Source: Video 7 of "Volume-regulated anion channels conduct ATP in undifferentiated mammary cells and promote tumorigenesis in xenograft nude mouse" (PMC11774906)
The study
The authors image ATP release from cultured mammary cells in real time and test whether volume-regulated anion channels (VRACs), which need the subunit LRRC8A, play a part in it.

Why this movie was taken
It compares LRRC8A knockdown with control cells. Three MCF7 human breast cancer cell cultures, on separate collagen-gel patches, share one cover glass: non-targeting shRNA control and two LRRC8A shRNAs (shA1, shA2). By the methods, control lies near an edge mark with shA1 to its right and shA2 to its left, but nothing in the frames labels the patches or shows the mark. The stimulus is sphingosine-1-phosphate (S1P, 1 µM), given after 30% hypotonic solution; the frames do not mark when solutions were changed. Luciferin-luciferase in the bath emits light where ATP is present, so brighter grey means more ATP; cells themselves are not shown. The printed clock appears to be min:s, running from 00:09 to 07:30, about 3 s per frame. No scale bar.

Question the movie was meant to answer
Does ATP luminescence change during the recording, when and where, and does it differ among the three patches?

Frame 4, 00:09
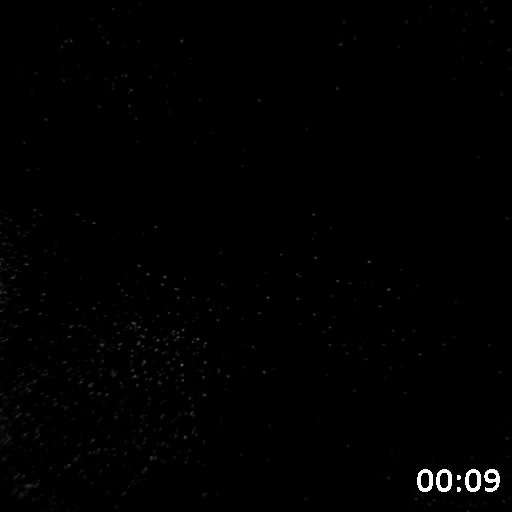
Three patches of MCF7 cells share one bath, so ATP leaving any of them meets luciferase and luciferin outside the cells and is reported as light. Cells hold millimolar ATP while the surrounding fluid normally has very little, because release is slow and ecto-nucleotidases degrade what escapes; an opened ATP-permeable pathway can therefore raise extracellular ATP quickly. VRACs, hexamers that require LRRC8A, open when hypotonic solution swells cells. S1P also activates them through its G-protein-coupled receptors without swelling, and in earlier work it made MCF7 cells release ATP, less so after LRRC8A knockdown [PMC8401269]. The knockdowns here ask again whether these cells need LRRC8A: if VRAC carries or controls the release, shA1 and shA2 should glow less than control. Exocytosis, other channels or leakage from damaged cells could also contribute.

At 00:09 the system is close to quiet, but not dark. A very faint, roughly round glow suggests one culture already sitting in a little ATP, with a separate band of light along the nearby edge of view. Two still fainter loose clusters also stand above the dark gaps between them. Slight basal release or ATP left from handling or an earlier solution could explain all of these. Single specks are probably photon or detector noise, so I would not read them as cells. Neither the patches' identities nor whether hypotonic solution is already present can be told from this frame.

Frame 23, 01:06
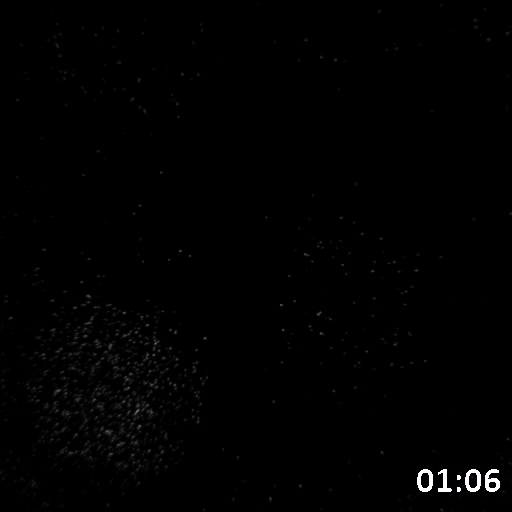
One patch of cells has begun to release ATP faster than diffusion, mixing and ecto-nucleotidases can clear it. Its luminescence is still dim, but by 01:06 it fills a compact, roughly round area beside mostly dark bath, as expected if the cells there are the source. Before this, the faint starting glow over the patch and the nearby edge fell to about a quarter between 00:30 and 00:45, and what remained was smeared toward that edge. ATP already in the fluid was therefore probably washed away by a solution change. The patch then brightened about eightfold from 00:48 to 01:06, so a stimulus arriving with that change is a plausible trigger.

The other two areas dipped too and have only returned to about their starting level, sparse but above the dark gaps. Release is thus uneven between areas, but without patch labels this cannot yet be credited to LRRC8A. Swelling-opened VRAC, S1P signalling and mechanical disturbance from fluid addition all remain possible triggers.

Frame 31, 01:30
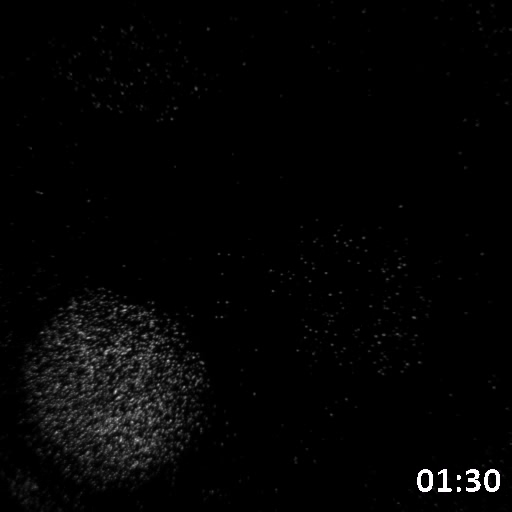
The cells of the bright patch are not just adding ATP faster than it is lost; their net output is growing. From 01:06 to 01:30 the luminescence rises about fivefold, and faster in the second half than the first, while the patch outline hardly moves. Constant release would give a straight or flattening ramp, so the upward curve favours a pathway that is still opening or being recruited. Nearly the whole patch brightens together, its lower part most, without isolated flares or a travelling front. That favours a shared stimulus over lysis of a few cells. Progressive VRAC opening over tens of seconds would fit, but S1P-driven exocytosis could look similar.

The other two areas now stand out as compact, sparse clusters in constant places, so they are probably the other two cultures. Each gains two- to threefold, but from so little that the absolute rise is only a few per cent of the bright patch's. They may be releasing a little ATP, or partly scattering light from their neighbour. One strong and two weak patches would match control against two knockdowns, but the patches are unlabelled, and cell number could also differ.

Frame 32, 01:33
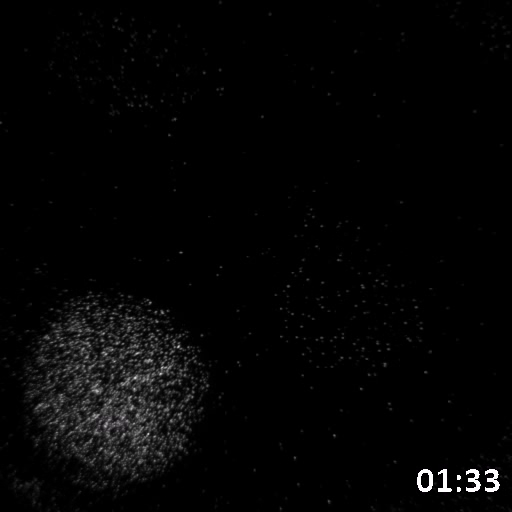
The strong culture's cells go on accumulating ATP around themselves: even across these 3 s the patch's mean luminescence rises by roughly a seventh, in line with the climb before it. The eye barely catches so short a step, but there is no pause in which release and loss come into balance. The edge of the patch is essentially unchanged.

The brightest grains within the patch sit in different places from those at 01:30. This fits photon and detector noise on a patch-wide ATP signal better than particular cells bursting or releasing repeatedly. The lack of outward spread suggests that ATP stays concentrated near its source. The two weaker cultures remain sparse and do not change measurably over one frame, so nothing yet points to a response to ATP from their neighbour. The difference between patches persists, but its link to LRRC8A remains unassigned.

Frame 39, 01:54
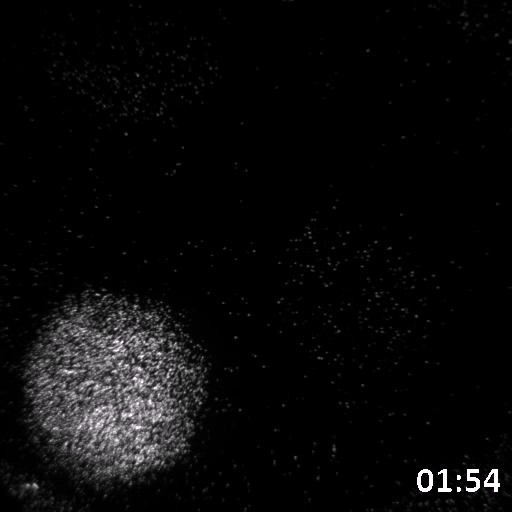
The strong culture is putting out ATP far faster than it is lost: its luminescence more than doubles from 01:33 to 01:54, and the climb is steeper than before 01:30. The cells brighten across the whole patch, most in its centre and lower part, perhaps because cells are denser or release more there. A rise that keeps steepening for nearly a minute probably reflects a pathway still being opened, such as VRACs or continued exocytosis, rather than a brief burst.

The patch edge stays put as the signal grows. Over tens of seconds ATP diffuses only a few hundred micrometres, so a patch millimetres wide would keep its outline even without rapid breakdown; the missing scale bar leaves this a guess.

Both weak cultures also gain, the upper one by over half and the other by about a third. Their rise follows the strong patch, so it could be slight release or light scattered from that patch. The absolute gap between strong and weak cultures is widening, but which of them lack LRRC8A is still unknown.

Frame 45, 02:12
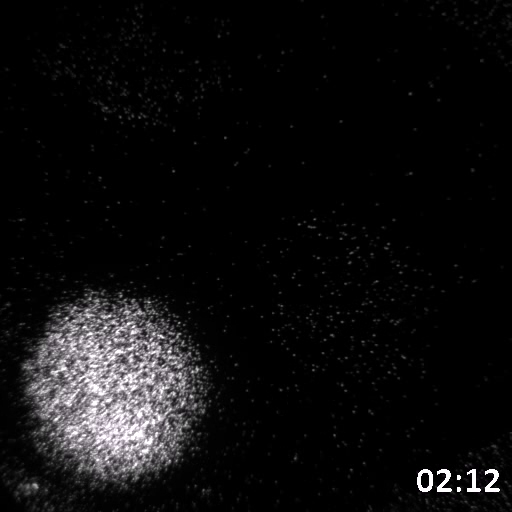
The cells of the strong culture are near their fastest net ATP release so far, more than a minute after their glow became distinct. Mean luminescence rises by about half from 01:54 to 02:12, across the whole patch, with no burst or decline. If swelling-opened VRACs supply this ATP, they have probably not yet been shut down by regulatory volume decrease, the ion and water loss that returns swollen cells toward normal size over minutes. Continuing S1P signalling or exocytosis could also sustain the rise.

The lower centre stays brightest throughout, which supports a lasting local difference in cell density or release. Its brightest grains now reach display white, so further increases there will be under-reported.

Both weak cultures gain again, by roughly a third, staying at about 3% of the strong patch's brightness. Faint light at the corner of the view, away from the patches, grows as well, so part of this gain may be scatter. There is no sign of a large delayed response, and the absolute contrast between patches keeps growing, though its genotype is still unassigned.

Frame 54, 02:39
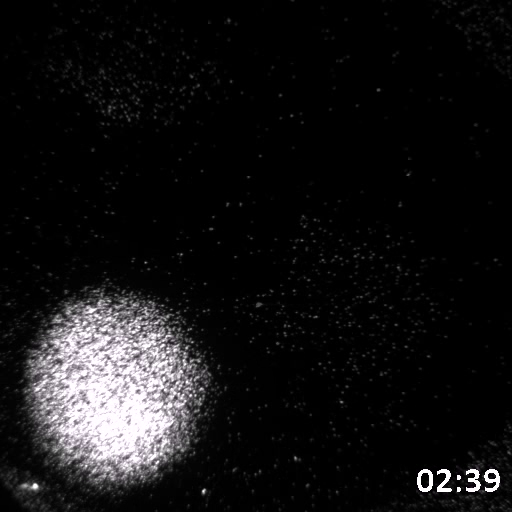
The strong culture's cells are still outpacing ATP loss about 90 s after their glow became distinct. From 02:12 to 02:39 luminescence climbs across the whole patch, by about as much per second at the unsaturated lower margin as before, with no sign of the release pathway closing. The lower centre now reaches display white, so the growing white area there marks rising ATP cut off by the display limit, not ATP flowing outward; the patch edge has barely moved.

A rise this long fits a pathway held open, or repeatedly re-engaged, better than one brief burst. Released ATP may help sustain it: in astrocytes, ATP acting on P2Y receptors activates VRAC [PMC11177392]. Such feedback is a guess here, and steady release with slow clearance would look the same.

The two weak cultures gain about another third, so they are not static, but they hold at roughly 2–3% of the strong patch. The upper one is brightest on the side facing the strong culture, as scattered light would be, and a corner away from the patches brightens too; the other shows no such gradient, so a little release of its own is possible. Any strong feedback appears confined to the bright patch. Patch genotype remains unassigned.

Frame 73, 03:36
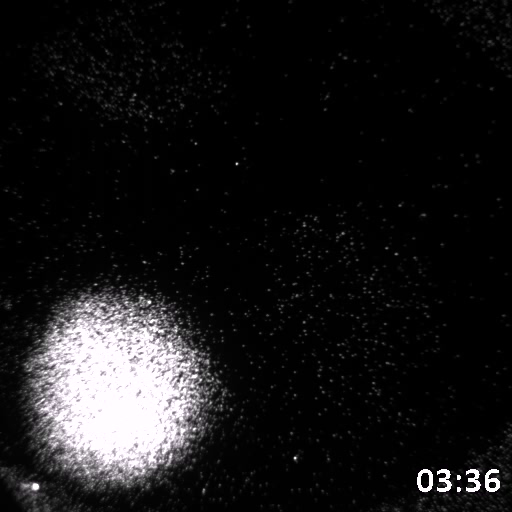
The strong culture's cells have nearly reached balance, with ATP release now only just exceeding loss. From 02:39 to about 03:18 the luminescence spreads to display white from the lower centre up through most of the patch, most likely because regions with less ATP reach the same display limit later. From 03:18 to 03:36 the mean hardly changes. The centre can no longer report a rise, but the unsaturated upper and lower margins also flatten, so the slowing is probably real.

VRACs could be closing as cells recover volume, or breakdown and diffusion could be catching up with steady release; luciferase light cannot separate these. The two sides have begun to part: after about 03:18 the left margin starts to dim while the right margin still brightens and creeps outward. Bath flow carrying ATP rightward would fit, or release waning first in the left-hand cells.

Both weak cultures gain a further fifth or so, still at about 2–3% of the strong patch, keeping pace with it rather than igniting late. Minutes in the shared bath have not recruited them to strong release, so their low output looks less like a short delay, although lower cell number still fits.

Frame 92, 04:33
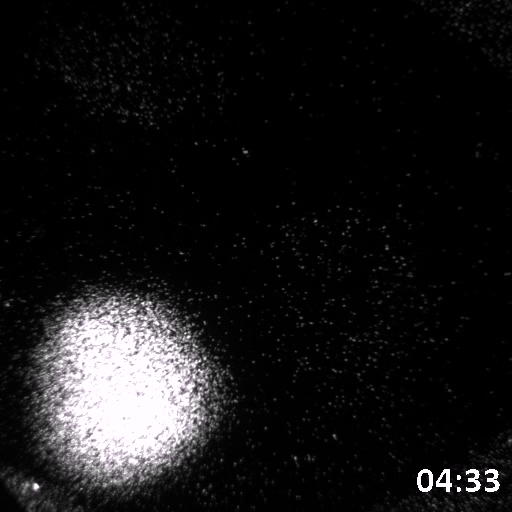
The strong culture has passed through a plateau: its cells released ATP about as fast as diffusion and breakdown removed it until roughly 04:15, and by 04:33 the balance is just starting to tip toward loss. The patch's mean luminescence holds level at first and ends about 3% lower, and the area at display white shrinks slightly. ATP still has to be supplied to hold this level, so the pathway has probably not shut, although slow clearance of ATP already released could also keep the glow up for a while. Partial VRAC closure during volume recovery, fading S1P signalling or declining luciferase activity could each have ended the climb.

The glow also moves clearly sideways: the left margin loses about a third of its light while the right margin gains about a third, and light grows in the bath just beyond it. Slow bath flow carrying ATP to the right explains both; earlier shutdown in the left-hand cells would explain only the dimming.

Both weak cultures stop gaining and slip slightly, together with the strong one, and show no late release. The contrast has stopped widening but persists.

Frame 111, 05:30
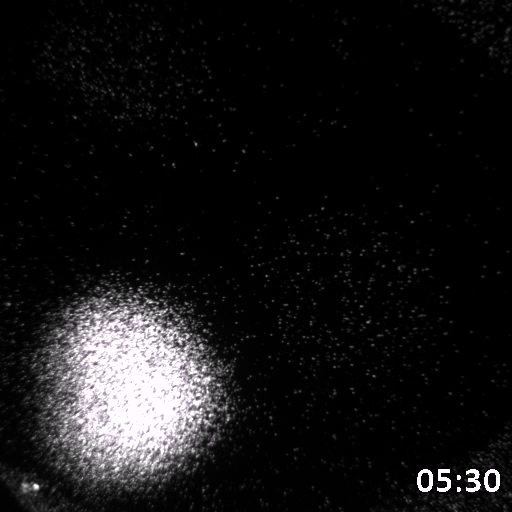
The strong culture's balance has tipped: over most of the patch, ATP is now lost by diffusion, breakdown and transport faster than the cells release it. From 04:33 to 05:30 mean luminescence falls by about a tenth, and the area at display white shrinks and turns grainy, mainly from the left and lower left, so ATP there has fallen back below the display limit. The decline is gradual, as expected if the release pathway is winding down while ATP clears slowly. VRACs closing as cells regain volume would fit this timing, but S1P receptor desensitisation, depleted releasable ATP or loss of luciferase activity could also contribute.

The right margin brightens by about a fifth and the bath just outside it by about two fifths, while the left interior loses over a third. Uniform luciferase decay cannot explain this, and neither can early shutdown on the left alone, so fluid drift carrying ATP rightward is the likelier part of the cause.

Both weak cultures stay sparse and drift down slightly with the strong one, which makes a merely delayed response less likely. The contrast is narrowing but still large, and its genotype remains unassigned.

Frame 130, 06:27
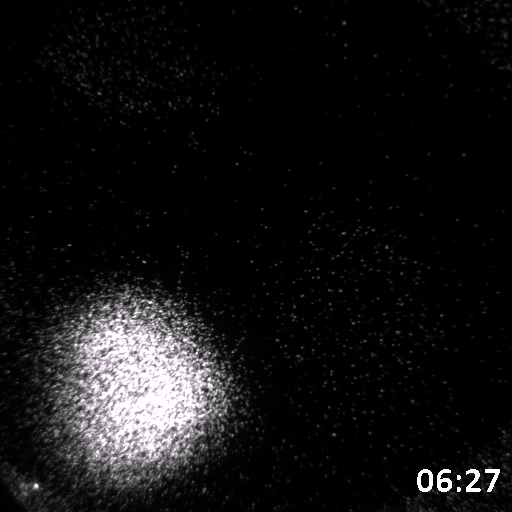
The strong culture's cells keep losing ground to ATP breakdown and diffusion. From 05:30 to 06:27 the solid white core breaks into grains and shrinks toward the right of centre. Much of the patch is now below the display limit and reports the fall directly. ATP declines slowly, with no abrupt drop, and the patch is still far brighter than the others after nearly a minute. That suggests release is tapering rather than stopping at once, although slow ATP clearance could hide a sharper shutdown. Gradual VRAC closure during volume recovery remains plausible, but so do waning S1P signalling and luciferase decline.

The left interior dims most, by about a third, and the upper and lower parts less, while the right margin holds and the bath just beyond it brightens by about a quarter. ATP drifting rightward in the bath would explain both; earlier shutdown in the left-hand cells would explain only the dimming.

Both weak cultures fade as well, by about a seventh and a quarter, at much the same pace as the strong one. Scattered light from it, or slight release with the same time course, would behave this way; their cells show no late release. The contrast narrows because the strong culture fades, and its genotype remains unassigned.

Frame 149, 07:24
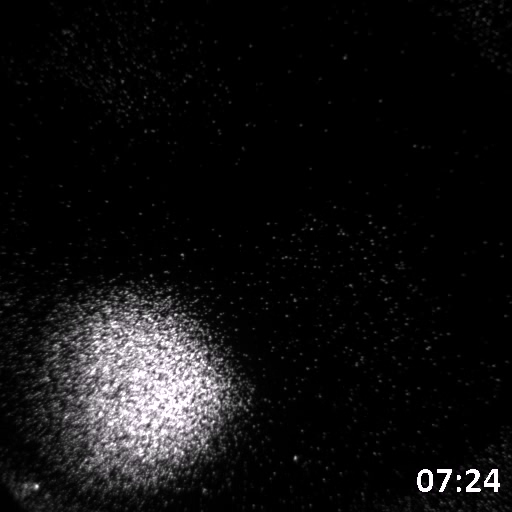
The strong culture's cells still supply ATP more slowly than it is lost. From 06:27 to 07:24 the solid white core breaks up into scattered white grains right of centre, so luciferase now reports the fall across nearly the whole patch, a further drop of about 15%. It remains gradual, with no second rise, as expected from tapering release and slow clearance. VRAC closure during volume recovery is still only one candidate.

The loss is uneven. The left interior falls by nearly a quarter and the right interior by less than a tenth, while the right margin holds and the bath beyond it brightens by another quarter. Rightward drift of ATP therefore still looks likely, with diffusion probably softening the profile; only the already dim far-left margin is level. Luciferase decline alone should dim every part in proportion.

Both weak cultures stay sparse, the upper one falling along with the strong patch and the other little changed. By 07:24, one culture has risen, plateaued and begun to decline, while two glow at about 2–3% of its brightness and follow its course. That fits control against two LRRC8A knockdowns, but unlabelled patches and unknown cell numbers leave it unproven here.

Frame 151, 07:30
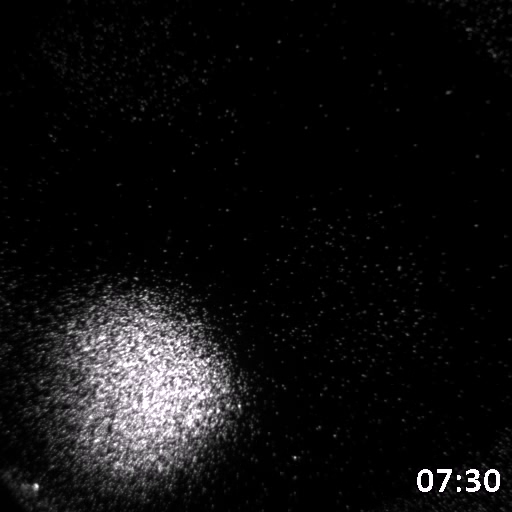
The strong culture did not visibly change over these last 6 s. Its core, rim and outline match 07:24 apart from grains that move from frame to frame, so ATP loss outpaces release too slowly to register here. When the recording ends, the cells still sit in ATP far above that around either neighbour, more than six minutes after their glow became distinct. Release has probably tapered without fully stopping, although slow clearance of ATP already outside the cells could also leave this glow.

Both weak cultures end sparse and dimmer than at their own faint maximum near 03:36, with no late response. The recording thus closes on one culture that rose, levelled off and partly declined, beside two whose much fainter light followed the same course, as scatter or slight release would. If the strong one is control, MCF7 cells need LRRC8A for most of this release. Luminescence alone could not say whether ATP passes through VRAC itself or VRAC activity triggers another route, such as exocytosis.

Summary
Hypotonic swelling can open VRACs, and S1P can also activate them; in earlier work S1P made MCF7 cells release ATP in a slow, patch-wide rise that LRRC8A knockdown suppressed [PMC8401269]. ATP that leaves by this or another route is reported as light by luciferase in the bath, so luminescence tracks the balance of release against loss. A faint initial glow (00:09), probably ATP already in the bath, was cleared by 00:36–00:45, probably by a solution change. One culture then began net release and was distinct by 01:06. Its whole area brightened together, without a travelling front, and the climb steepened until about 02:12, which favours a pathway still opening. The climb slowed around 03:18, stayed near a plateau until about 04:15 and then gave way to slow loss, although display saturation hid the true peak. The glow was dimmer but still strong at 07:30.

The other two cultures stayed faint but were not constant. Both rose until about 03:36 and then fell, holding close to 3% and 2% of the strong patch's brightness from about 02:12 onward. A corner of the view away from the patches followed the same course. Much of this light may therefore be scatter from the strong culture, though slight release with the same timing would look alike. In Movie S6, another three-patch recording, the weak patches instead kept gaining after the strong one levelled off, so independent late release can be seen when it occurs.

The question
The movie answers this partly. ATP luminescence clearly changes: one culture rises from about 00:48, reaches display white in places by about 02:12, levels off around 03:18–04:15 and declines through 07:30. The patches clearly differ, as the 01:33, 02:39 and 05:30 frames show: one strong culture beside two weak ones. That is the pattern expected if control cells release ATP and both LRRC8A knockdowns release little. The frames cannot confirm it. In a triangle of patches, the left/right layout fits any of the three as control unless the edge mark is seen. Cell number, knockdown level and the times of hypotonic solution and S1P are also not shown.

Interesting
1. The ATP peak moves within the strong culture, from lower centre (02:39) to right of centre (05:30, 07:30), and its right margin extends by nearly a fifth of the patch width. Fluid drift could explain both; earlier shutdown in left-hand cells could explain the dimming there but not the extension. I am confident of the shift and moderately favour drift. Tracking a dye in the bath alongside cell-surface ATP sensors would separate them.

2. Release outlasts a brief burst, and ATP remains high at 07:30. A pathway held open, perhaps by P2Y feedback as in astrocytes [PMC11177392], or slow ATP clearance could explain this. I am moderately sure that release is prolonged. Apyrase, ecto-nucleotidase or P2Y blockers, late VRAC block and unsaturated recording would test it.

3. The weak cultures' light rises and falls with the strong one but never ignites. Scatter explains the fixed proportion, and the upper culture is brightest on the side facing the strong one; the other lacks that gradient, so knockdown cells may retain slight release. I lean toward scatter for most of it. Imaging each culture alone, adding ATP directly and restoring shRNA-resistant LRRC8A would help.

